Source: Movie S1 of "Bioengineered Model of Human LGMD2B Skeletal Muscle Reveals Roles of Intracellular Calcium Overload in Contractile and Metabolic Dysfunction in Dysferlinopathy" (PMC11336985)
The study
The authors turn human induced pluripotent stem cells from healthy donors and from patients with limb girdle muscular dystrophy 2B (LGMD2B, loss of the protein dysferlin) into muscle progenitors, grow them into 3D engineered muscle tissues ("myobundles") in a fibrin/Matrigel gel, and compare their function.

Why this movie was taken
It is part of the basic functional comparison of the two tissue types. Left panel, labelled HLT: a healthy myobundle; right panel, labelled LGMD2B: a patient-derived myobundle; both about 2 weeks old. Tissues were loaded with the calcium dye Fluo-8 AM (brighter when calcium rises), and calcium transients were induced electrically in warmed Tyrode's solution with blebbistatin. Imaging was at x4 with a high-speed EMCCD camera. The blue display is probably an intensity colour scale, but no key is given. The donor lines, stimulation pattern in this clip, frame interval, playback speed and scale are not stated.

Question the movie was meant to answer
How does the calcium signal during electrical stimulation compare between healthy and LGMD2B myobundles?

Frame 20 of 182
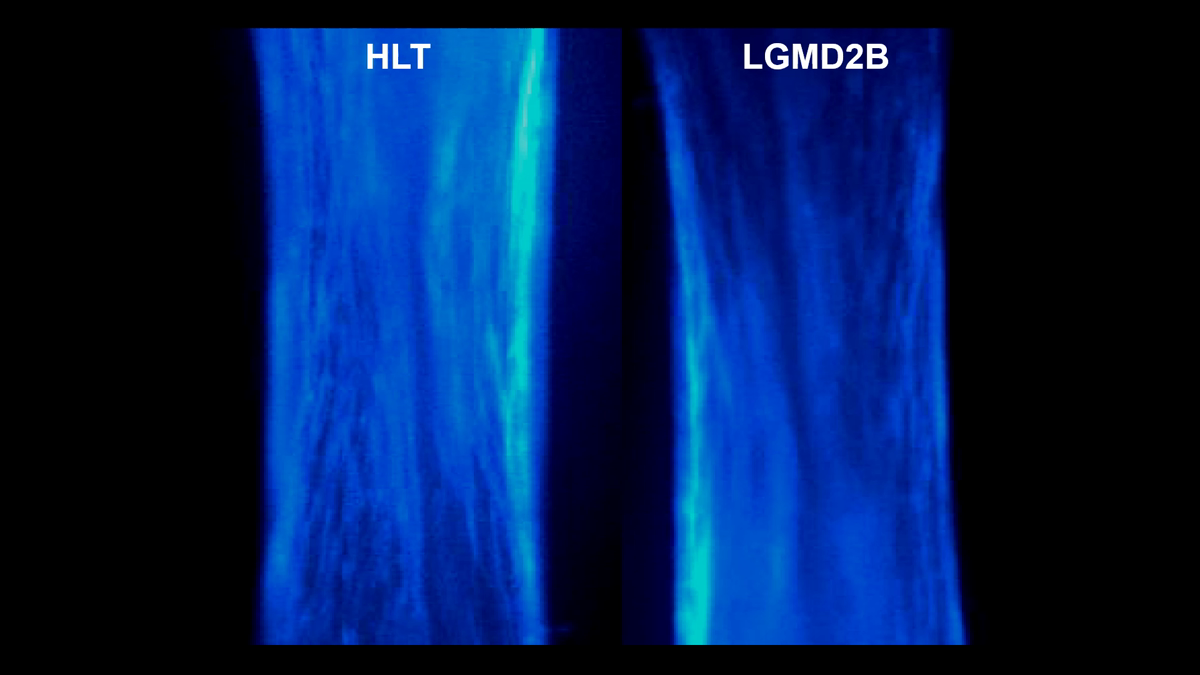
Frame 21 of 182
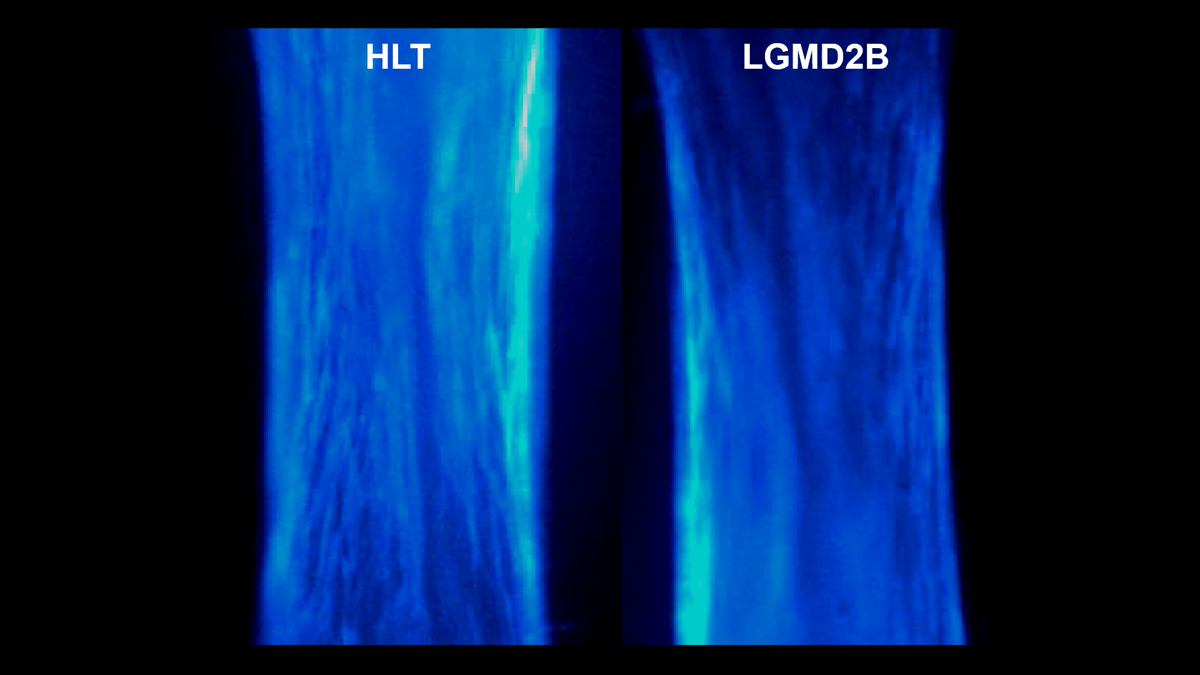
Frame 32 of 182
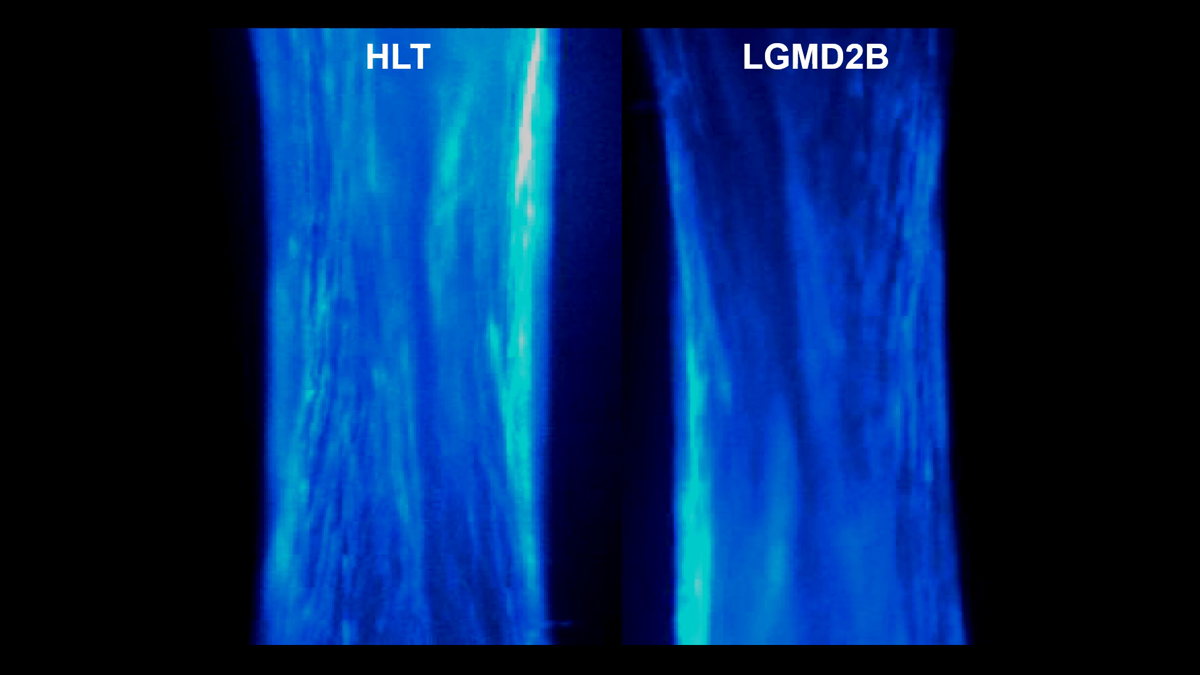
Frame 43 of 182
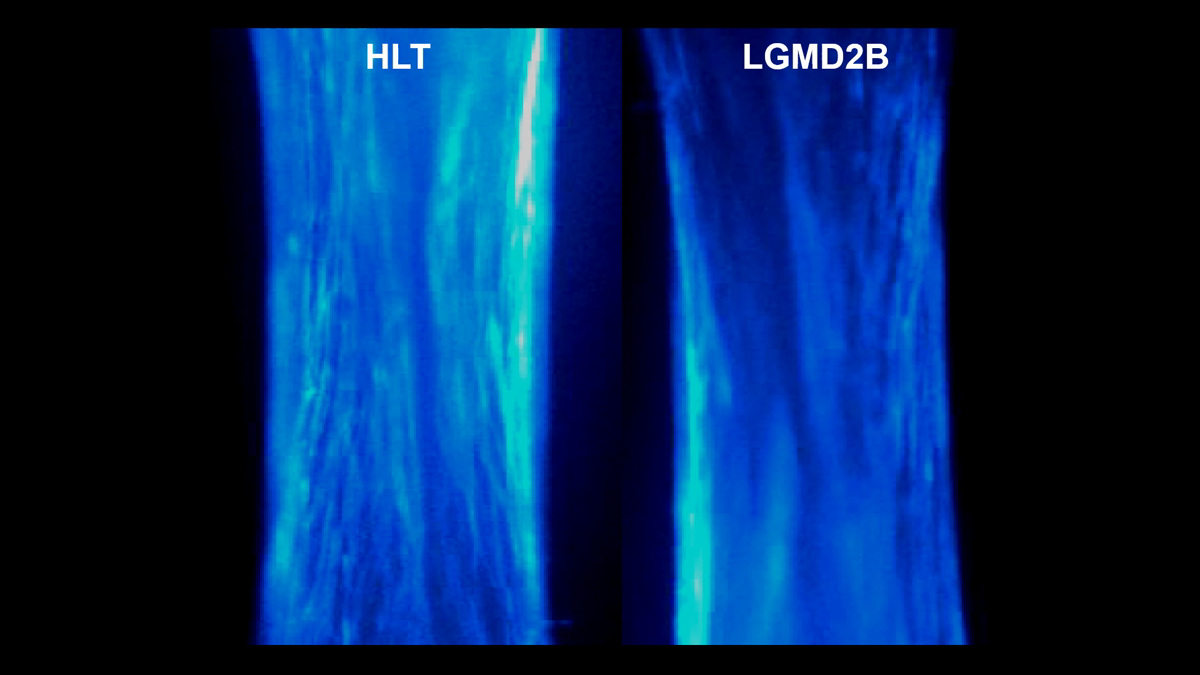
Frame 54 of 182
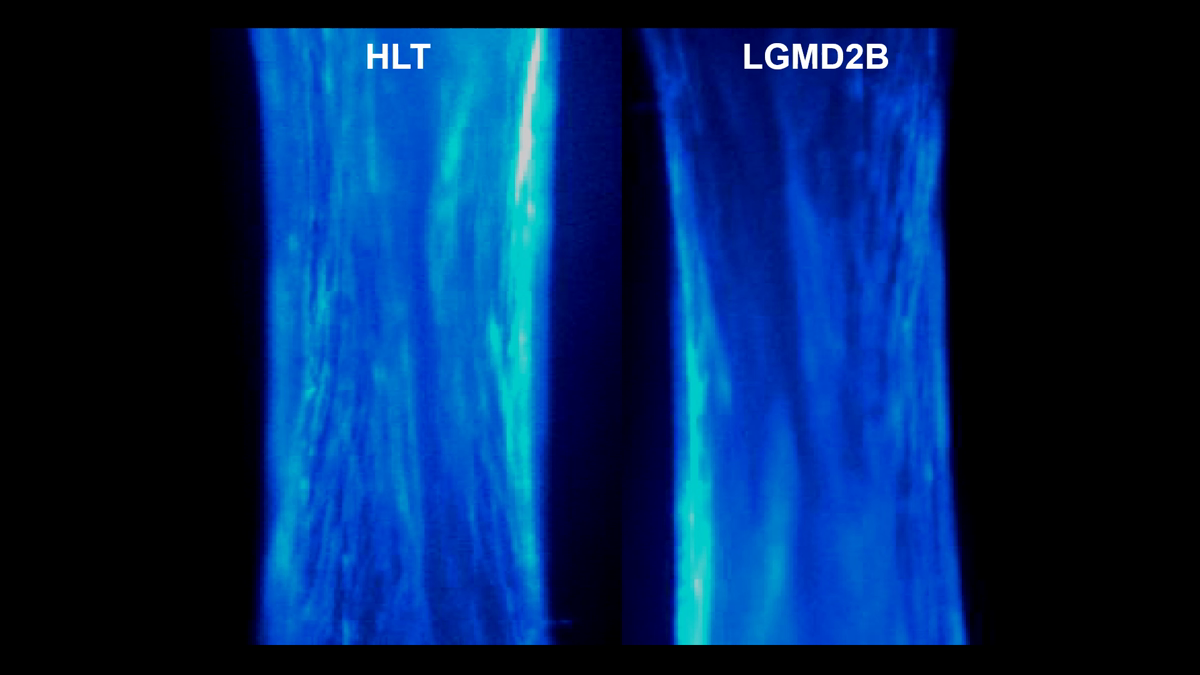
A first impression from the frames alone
A group of patient fibres loses calcium signal while the rest of the tissue holds its plateau. Frames: the wedge brightens with the whole tissue at frames 20-22, darkens between about frames 22 and 27, and stays dark through the plateau. The adjacent margin and central strand hold or gain, and a lower lobe stays brighter, so the bright part seems to retreat along the tissue axis. The notes put the loss at about a third of the local rise. Established: during a train, fibres can lose release through action-potential or T-tubule conduction failure, ryanodine receptor inactivation or store depletion, and dysferlin sits at T-tubules. Inference: the wedge may be a release drop-out that the tissue-average trace hides. The strongest alternative is movement: dimming coincides with the lengthwise slide, so brighter fibres may have moved out of focus or out of the wedge.

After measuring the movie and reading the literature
One patient muscle region dims during stimulation
In the only patient-derived engineered muscle filmed (one stimulation train), a band of tissue lights up with its neighbours, then loses over a third of that signal in a few frames and stays dim; calcium fade in some deep fibres is the likelier cause, but a shift in depth is not excluded.

During tetanic stimulation a muscle fibre should hold its calcium until the pulses stop. The test that would decide whether this one failed to, a reference dye or optical sectioning, is not available, and the clip is one train looped. What follows is 1 patient bundle, 1 healthy bundle, 1 train.

Seen: an oblique band in the patient bundle rises with its surroundings, peaks at frame 21 and falls to 0.63 of its early rise by frame 40. Margin, strand, lobe and right side end at 1.10-1.43. The raw green channel shows the same opposite changes. Loss above 15% late in the train covers 8.5% of patient tissue and none of the healthy tissue, which has only small shallow dips. The patient bundle's right edge also dims early but recovers by frame 53. The band dims nearly at once along its length, so the retreat along the axis is not real propagation.

For calcium fade: no in-plane shift restores the signal. Relative to three of four neighbours the band stays at about half brightness after the train, when strand and right side have slid back. The part that differs from neighbours decays with a time constant of 5.2-5.6 frames, close to post-train recovery of 6.9-7.9 frames, as if release in some fibres nearly stopped.

Against: light summed over the band and its flanks is nearly constant, as redistribution would give, though the flank's gain is no larger than usual in healthy tissue. Texture contrast, which I first took as evidence against defocus, rises everywhere and is withdrawn; the lost light is diffuse, so it lies out of focus or left focus. Margin motion in two axes explains 72-76% of the variance against 91-97% for an exponential whose time constant came from the same band. Relative to the margin the band partly recovers. I therefore put calcium fade at about 55% and movement in depth at about 33%.

The paper measures peak-to-trough amplitude and plots climbing traces (Fig. 2E); neither there nor in Figures 5-6 or the supplement legends is regional fade reported. Fade within a tetanus that differs between fibres is known in fatigued mouse fibres (PMC4393149). Only the setting is new. Mechanism and any link to dysferlin are untested. Reference dye, rested repeat trains, caffeine on faded fibres and several bundles of each type would decide.

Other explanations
(a) Movement in depth or focus change with residual contraction, about 33%. For: timing overlaps motion, summed local light is nearly conserved, and the lost light is diffuse. Against: ratio to three of four neighbours does not recover as tissue slides back; margin ratio does in part.
(b) In-plane movement, about 5%. Tracked shifts mostly 1-4.5 px along, up to about 2 px across; axial profile at f21 is nearly flat over y300-420 (103-114); no searched shift restores the signal.
(c) Display, compression or bleaching, about 2%. Both raw channels fall while neighbours rise and baseline is flat.
(d) Other or mixed, about 5%.

Causes within the fade reading, not alternatives to it: ordinary fast-fibre decline looks too small (type IIB tetanic peaks 12.13 to 11.96 uM over a short train in mouse; PMC8624975). Dysferlin-specific failure to sustain release is untested: one bundle of each type. Excitation failure, receptor inactivation and store depletion cannot be separated here.

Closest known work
Nearest: PMC4393149 (opened). Single mouse FDB fibres: defines partial and complete fade of calcium within a tetanus, differing between fibres. Same: calcium peaks then drops while stimulation continues, in some fibres only. Differs: appears after about 100 tetani of fatigue, more often when KATP channels are blocked or absent; unfatigued fibres held the plateau; not dysferlin, human or engineered tissue. Left as new: only the setting (a region of one dysferlin-deficient human myobundle, early in a single filmed train; earlier stimulation of that bundle is unknown).

PMC4743112 (opened): fibres with defective excitability under field stimulation in wild-type and mdx mice; no progressive fade in the passages read.
PMC8342512 (opened): dysferlin-null fibres at twitch, 40 and 80 Hz for 100 ms; smaller transients at twitch and 80 Hz; short trains.
PMC9669649 (opened): dysferlin-null fibres at 1 Hz; reduced transients, waves after osmotic shock.
PMC8624975 (opened): fibre-type tetanic calcium; small decline in fast fibres.
PMC4337710, PMC5760720 (opened): tetanic calcium in human myobundles as amplitude; no regional fade in passages read.
PMC12609527 and PMC3944681 (opened by keyword): nothing on tetanic fade in what was returned.

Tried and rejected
Repeat within the movie: second train is a duplicate.
Pulse-ripple test: central strand has a strong roughly 2.5-frame ripple, the wedge almost none, but the bright margin, which keeps its plateau, also lacks it, so not used.
Travelling retreat: half-times near-synchronous.
Texture contrast as evidence against defocus: withdrawn, because it rises in wedge, strand, lobe and healthy tissue alike.
Right-edge dimming as edge movement: my first label, withdrawn. The outline moves under about 1 px at most heights (up to 2.4 px at y460) while the edge strip dims and recovers; cause unknown.
Light-balance test: inconclusive.
Absolute dF/F comparison: not made, display scaling unknown.

